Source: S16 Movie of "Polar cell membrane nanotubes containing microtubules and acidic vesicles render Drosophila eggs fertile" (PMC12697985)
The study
The authors use fly genetics, live imaging and staining to study the two polar cells at the anterior of late egg chambers. These cells make a thin protrusion towards the oocyte, at the site of the micropyle, the eggshell channel for sperm entry. They ask how the protrusion forms and what it does.

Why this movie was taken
It is a control (upd-Gal4; UAS-dicer II/UAS-LAMP1-GFP), for comparison with egg chambers in which JNK signalling is reduced in polar cells by dominant-negative Basket. A late stage 13 egg chamber is filmed live in culture. Green is LAMP1-GFP, a lysosome marker expressed only in polar cells; there is no separate membrane marker. Grey is transmitted light, presumably DIC. Single panel; black corners are outside the image. Scale bar 20 µm. Methods give 1.5 min intervals and the caption 1 hour in total, but the file has 20 frames and no clock, so the true interval is uncertain.

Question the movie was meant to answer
Where is the LAMP1-GFP signal in the polar cells and their protrusion, and does its position change over time?

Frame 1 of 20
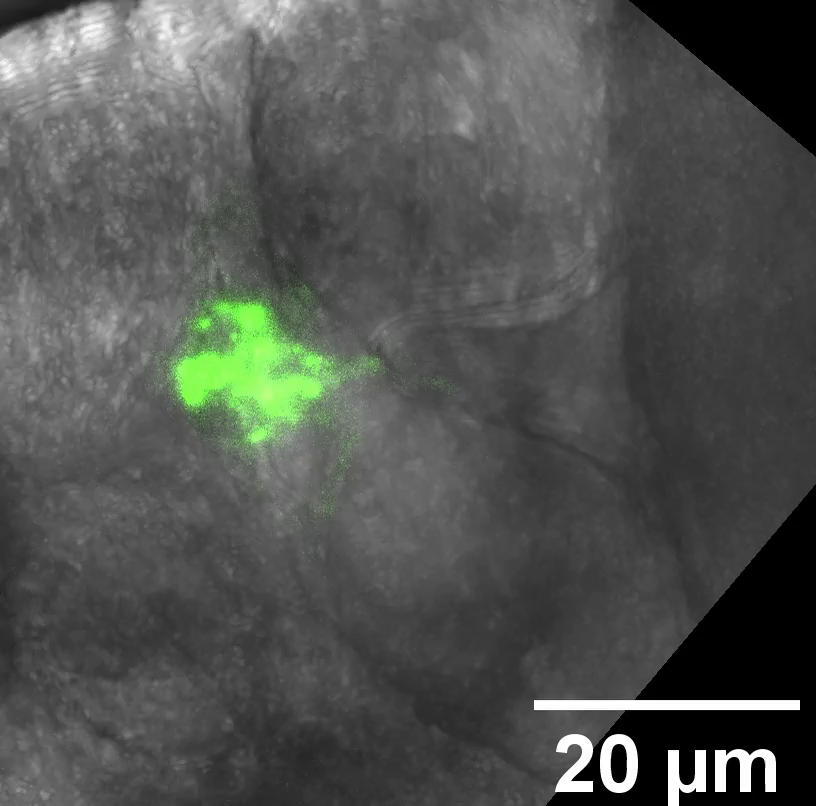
The two polar cells sit at the anterior of the egg chamber and shape the micropyle. In normal oogenesis they reach the oocyte within the border cell cluster. The surrounding follicle cells then secrete the eggshell, while the polar cells send a thin process toward the oocyte at the site of the sperm-entry channel. By late stage 13 the shell is largely built, so a process that occupied the channel would probably have to be withdrawn or dismantled to leave it open. Lysosomes could take part in that by degrading membrane and cytoplasm. This control shows where they sit when JNK signalling is intact.

At this moment the polar cells hold most of their LAMP1-GFP in their cell bodies, as a lobed mass about 11 µm across. Its rounded lumps and small separate spots suggest many crowded or enlarged lysosomes, though saturation hides individual ones and the border between the two cells. A weaker tongue of LAMP1-GFP tapers about 4 µm from the cell bodies into what is probably the base of the protrusion, with a faint patch farther along the same line, toward the presumed oocyte. Lysosomal membrane therefore seems already present in the protrusion, but sparse. With no membrane marker, the protrusion's true tip is unknown. Faint signal flanking the cell bodies could be out-of-focus light or low-level surface LAMP1. One frame cannot show direction of movement.

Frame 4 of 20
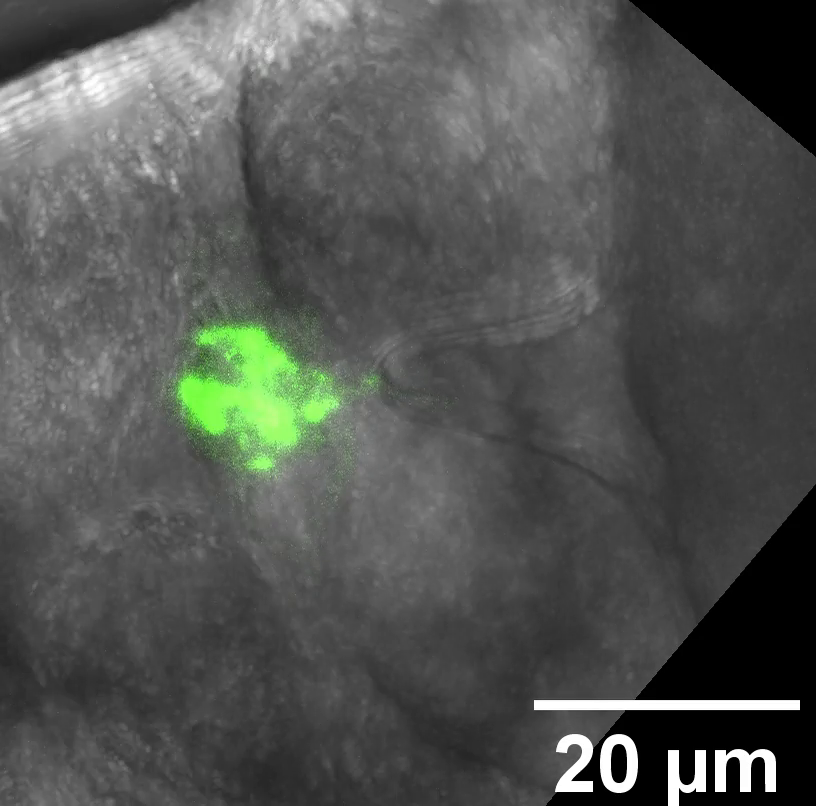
The polar cells are reshuffling lysosomes inside their bodies, with no clear net transfer into or out of the protrusion yet. A small separate LAMP1-GFP spot joins the neighbouring upper lobe, while a lump on the protrusion side becomes more distinct near the base. This could be lysosomes moving, touching or fusing, but one projecting over another would look the same. The dim pocket between lobes persists, so it is probably space that lysosomes cannot enter, perhaps a nucleus or large vacuole.

In the protrusion, the tongue thins to a sparse trail ending in a small spot, which stays beside the same bend in the presumed micropyle region. The fainter patch beyond it remains, dimmer. The thinning could reflect lysosomes leaving the base, but the flanking haze also dims, so focus or bleaching may contribute.

The cell bodies shift about 2 µm sideways to the protrusion, and the shell ridges and the oocyte edge slide the same way by about 1.3 µm. This is therefore mostly passive displacement of the whole anterior, not polar cell migration.

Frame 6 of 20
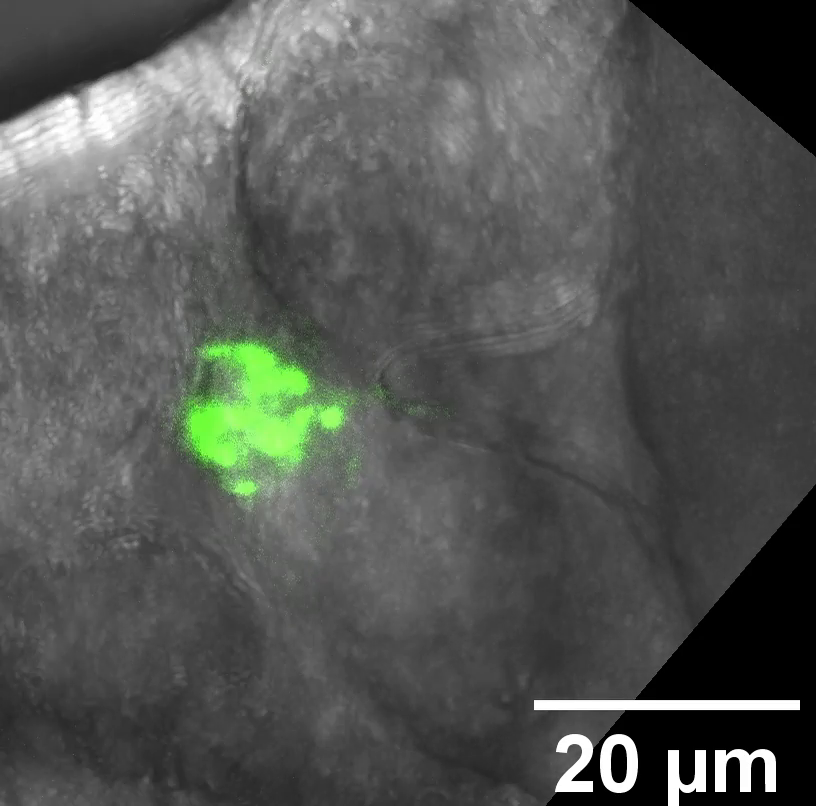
The polar cells keep rearranging their lysosomes, and the LAMP1-GFP lump on the protrusion side has become a distinct round body about 1.7 µm across. It looks separate at first and then nearly touches the main mass again, so it could be a large lysosome or a tight cluster at the base of the protrusion. It has not visibly entered the narrow process.

The small spot at the upper lobe also separates and then rejoins as a strip. This weakens my earlier suggestion of fusion: reversible contact or a changing focal plane fits better.

Farther out, LAMP1-GFP at the bend fades, while the short streak beyond it becomes slightly clearer. Some lysosomal membrane may have moved toward the oocyte, but the signal is too faint to track, and a tilt of the process through focus would look similar. The cell bodies shift another 1–1.5 µm, mostly sideways to the protrusion, again with the neighbouring tissue, so there is still no sign of sustained transport in either direction.

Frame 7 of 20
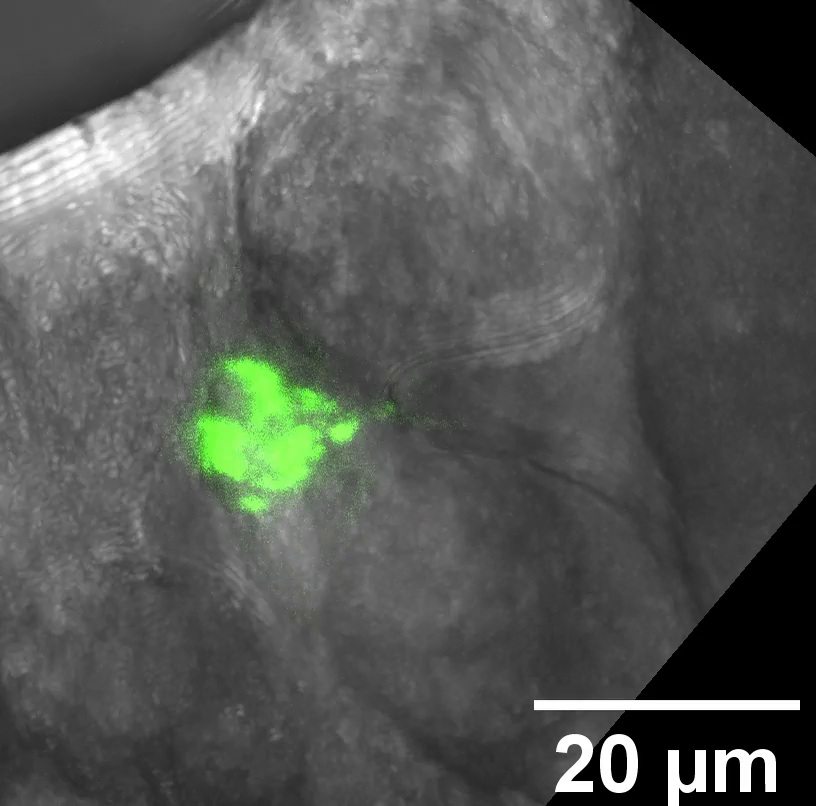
The polar cells are still rearranging lysosomes within their bodies, with no net transfer along the protrusion. A shoulder of the upper LAMP1-GFP lobe, on the protrusion side, becomes a dimmer, granular patch partly separated from it. The round body at the base elongates and again touches the main mass. A cluster loosening or turning would fit, as would a slight change of focus, which could also explain why the thin strip on the upper lobe disappears.

Farther out, LAMP1-GFP at the bend sharpens into a spot again while the streak beyond it fades, the reverse of the previous change. My suggestion that lysosomal membrane moved toward the oocyte is therefore weaker; focal flicker is enough.

The cell bodies, basal lump and bend shift together by about 1.4 µm. The egg chamber's nearby outer edge moves inward by about 2 µm, and the shell ridges and oocyte edge follow by nearly 1 µm. The whole anterior is probably settling, turning or being squeezed, carrying the polar cells and their protrusion passively.

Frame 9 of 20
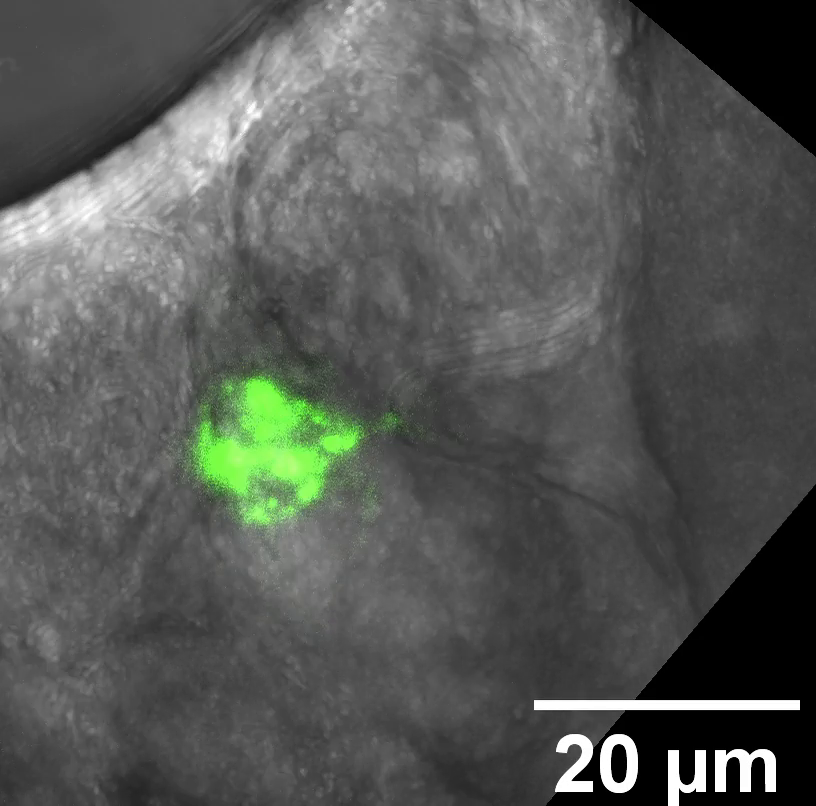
The polar cells are redistributing lysosomes around spaces inside their bodies rather than sending them down the protrusion. On the side that held the separate lower spot, LAMP1-GFP spreads into a broken ring around a dim pocket about 2 µm wide, which begins to open one frame earlier. The first dim pocket, by the upper lobe, loses part of its bright arch and keeps a patchy rim. Lysosomes may be crowding around large vacuoles or nuclei, but a cluster tilting through the focal plane could also reveal such gaps.

The basal lump merges more broadly with the main mass, then partly separates. The spot at the bend persists but becomes more diffuse, at nearly the same distance from the lump, so there is still no net transport.

The outer edge of the anterior tissue moves inward by about 4 µm, while the polar cells, the bend, the shell ridges and the oocyte edge all slide the same way by only about 1 µm. The polar cells are therefore carried with the shell and oocyte. The tissue on their outer side is probably compacting or changing shape, perhaps as nurse-cell remnants shrink, although the chamber rolling in culture would also bring its outline closer.

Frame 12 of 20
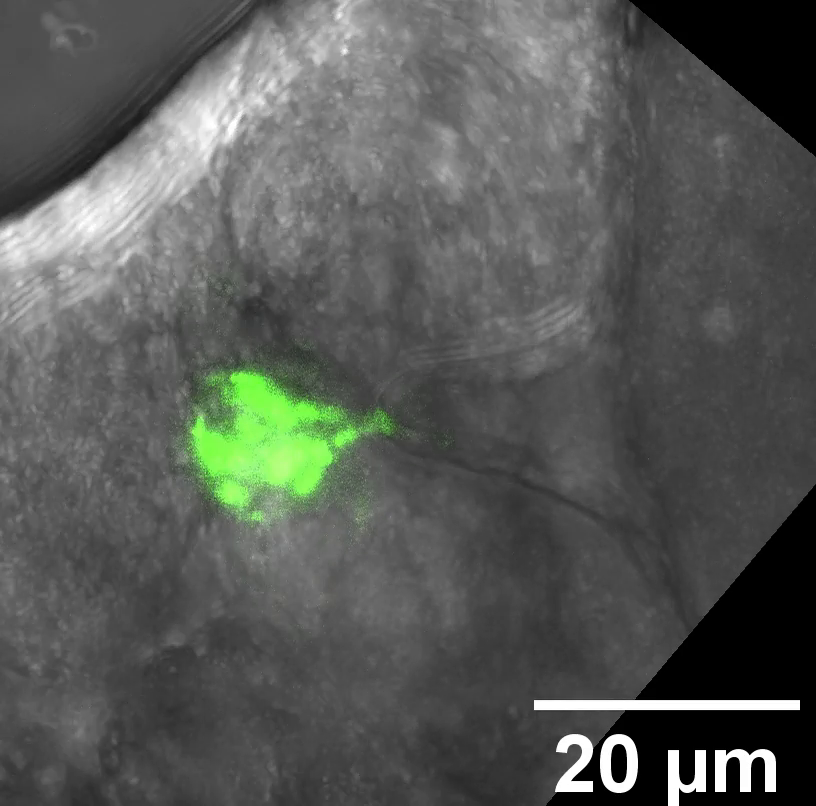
The polar cells now have more lysosomal membrane at the base of their protrusion. LAMP1-GFP at the bend brightens step by step to about twice its earlier level, then joins the cell bodies through a narrow, beaded bridge, while total LAMP1-GFP rises only about 10%. Meanwhile the round basal lump shrinks and stretches along the same line, so part of this lysosome cluster may be moving into the process. This is the first hint of net transfer toward the oocyte. The bright front stops at the bend, with only faint specks beyond.

The bend lies at the narrow tip of a wedge-shaped space that widens toward the oocyte, between the shell ridges and a dark line that now looks sharper. These are probably the two walls of the micropylar cone, with the bend at its neck, rather than the line being the process itself. A slight change of focus could still add to the brightening.

In the cell bodies, the lower pocket widens and then largely fills in, with lumps along its rim. That speaks against a fixed nucleus there and favours lysosomes shifting around it, or a tilt. The upper pocket persists, so it remains the better candidate for a nucleus or large vacuole.

The outer tissue edge has almost stopped moving inward and the polar cells barely shift, so squeezing poorly explains the new bridge.

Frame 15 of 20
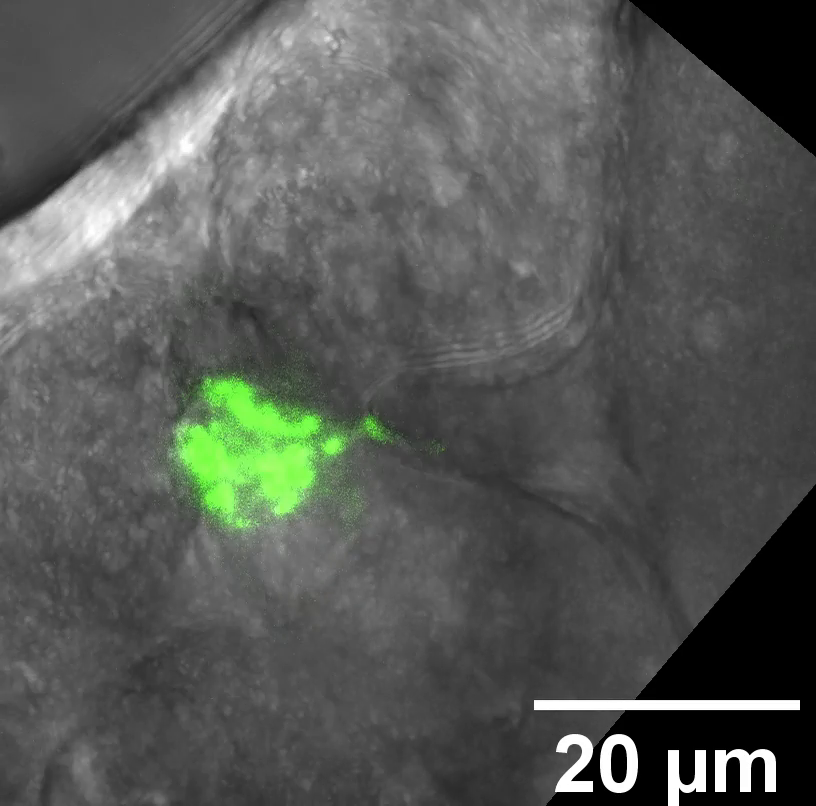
The polar cells lose the continuous lysosome bridge but keep the lysosomal membrane that has gathered at the neck of the protrusion. The bridge persists for two more frames, then breaks into a round LAMP1-GFP body at the base, a thin, dim link, and a streak at the bend. The streak does not dim as the bridge breaks. It now tapers along the process, and the signal in the 1–2 µm just beyond it roughly doubles, with faint specks about 5 µm farther on. Some membrane has therefore probably passed the neck toward the oocyte and stayed there, although a process tilting into focus could look similar. The streak itself stays beside the same point of the shell, about 3 µm from the basal body.

Inside the cell bodies, the mass loosens into an oblique upper band and two lower lobes, with dimmer cytoplasm between them. The lower pocket reopens and the upper one loses its outer rim. Lysosomes are probably regrouping, though tilt could contribute.

The cell bodies, the bend and the shell ridges shift together by about 1 µm, again consistent with passive carrying by surrounding tissue.

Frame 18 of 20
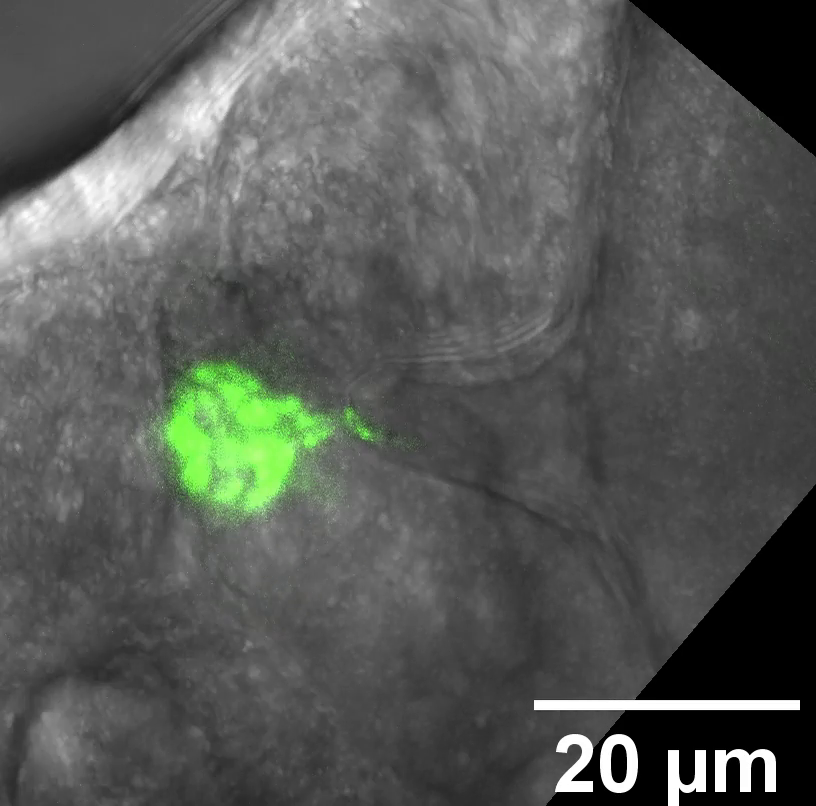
The polar cells now have lysosomal membrane farther along the protrusion. The LAMP1-GFP streak at the bend lengthens toward the oocyte by roughly 1 µm and becomes two-lobed. Signal at the neck itself falls by about a quarter, while signal just beyond it rises by about half and the trail 2–5 µm out doubles. That pattern fits membrane spreading outward inside an existing process, because the farthest visible point does not advance and the outermost specks fade. Shell detail also sharpens somewhat, so part of the gain could be focus.

At the base, the round body first merges with the cell bodies, then re-emerges as a cluster of smaller grains pointing toward the bend. It may be a loose group of lysosomes rather than one large organelle. A thin, dim link to the streak remains.

Inside the cell bodies, lysosomes break into smaller lumps spread around several dim pockets, without the cells' outline shrinking. A ring about 2 µm wide appears near the upper lobe, but it lies about 2 µm deeper than the earlier upper pocket, so it may not be the same vacuole or nucleus.

The shell ridges and oocyte edge shift 1–2 µm along with the polar cells, and the outer tissue edge now moves back outward. A rounded body also sharpens in the neighbouring tissue, so the whole anterior is probably drifting or tilting.

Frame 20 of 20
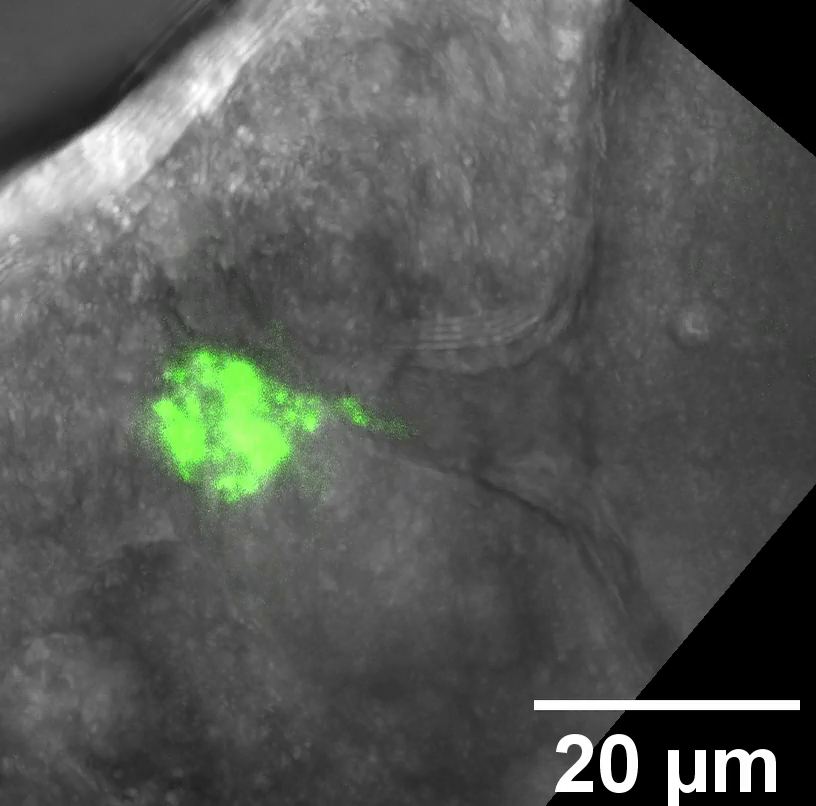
The polar cells end the film with more lysosomal membrane in the protrusion than at any earlier moment. The streak at the bend holds its brightness, and the trail 2–5 µm beyond it gains about another 75%, becoming an almost continuous tail. Its far end still lies about 5.5 µm past the neck, so membrane is filling the same stretch rather than advancing the limit.

At the base, the cluster resolves into several separate grains, supporting a group of small lysosomes. A faint haze still links it to the streak, which stays about 3–4 µm away. Inside the cell bodies, LAMP1-GFP regroups into two main lobes separated by a dim cleft, perhaps the boundary between the two cells. The ring near the upper lobe opens into this cleft, so it was probably not a fixed vacuole or nucleus.

Cell bodies, streak and shell ridges shift together by about 1 µm. The rounded body in the neighbouring tissue blurs while a vesicle on the oocyte side sharpens, so tilt or focus probably contributes.

Across this control, lysosomes concentrate in the cell bodies, while a smaller population in the protrusion grows and spreads toward the oocyte from about the middle of the film. They could support local breakdown of the process, but no degradation or withdrawal is visible.

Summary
The two polar cells at the anterior of the egg chamber send a protrusion toward the oocyte at the micropyle site. By late stage 13 the surrounding shell is largely built. Lysosomes could help dismantle such a protrusion, but this film shows only their positions. The interval is uncertain: 20 frames last about 28 min at 1.5 min per frame, or about 1 h by the caption.

Throughout, the polar cells keep most LAMP1-GFP in crowded clusters in their cell bodies. These clusters rearrange around dim pockets that open and close (frames 6–20), while the outline of the cells hardly changes. In the protrusion, signal at a bend, probably the neck of the micropylar cone, flickers without a trend until frame 9. It then about doubles (frames 9–12), joins the cell bodies through a beaded bridge (frames 12–14) and remains when the bridge breaks (frame 15). Signal then builds up progressively farther out (frames 15–20). The anterior tissue moves inward until about frame 9, pauses, and moves back after frame 15. The shell, oocyte edge and polar cells are carried together, and focus probably changes.

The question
The movie answers this with a caution about focus. LAMP1-GFP lies mainly in the polar cell bodies, with a smaller population in the presumed proximal protrusion, detectable to roughly 8–10 µm from the cell bodies and about 5.5 µm beyond the neck (frames 1, 15 and 20). Its position does change. Clusters regroup in the cell bodies (frames 6, 9, 15 and 20). In the protrusion the signal increases in sequence: at the neck (frames 9–14), just beyond it (frames 15–18), then 2–5 µm beyond it (frames 18–20). Total LAMP1-GFP rises only about 15%. This supports net spread of lysosomal membrane toward the oocyte, without advance of its outer limit. Tilt of the process into focus could add to it, single lysosomes cannot be tracked, and the missing membrane marker leaves the tip undefined. The film alone cannot show degradation or a JNK effect; that needs the Basket comparison.

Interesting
1. The protrusion gains LAMP1-GFP from neck to outer stretch, and the neck dims as the stretch beyond brightens (frames 15–18). This looks like outward delivery in batches through a narrow entrance. The protrusion's share of signal also rises over time in a late stage 13 control filmed with a membrane marker (S14). Confidence is moderate, because shell detail sharpens slightly in the last frames. Z-stacks with a membrane marker would separate delivery from focus.

2. Lysosomal signal stops at nearly the same place throughout, more than 10 µm short of the oocyte. The dark line that continues is probably a wall of the micropylar cone, not the process. In S14 the labelled membrane runs about 5 µm or more beyond the outermost clear LAMP1-GFP spot, so lysosomes here may likewise stop before the tip. Confidence is moderate for the pattern and low for the cause.

3. The basal body resolves into grains (frames 18–20), so it may be a docking cluster where lysosomes wait before the neck. Confidence is low to moderate. Unsaturated, faster volumetric imaging with a microtubule label, then dynein or kinesin knockdown in polar cells, would test this.

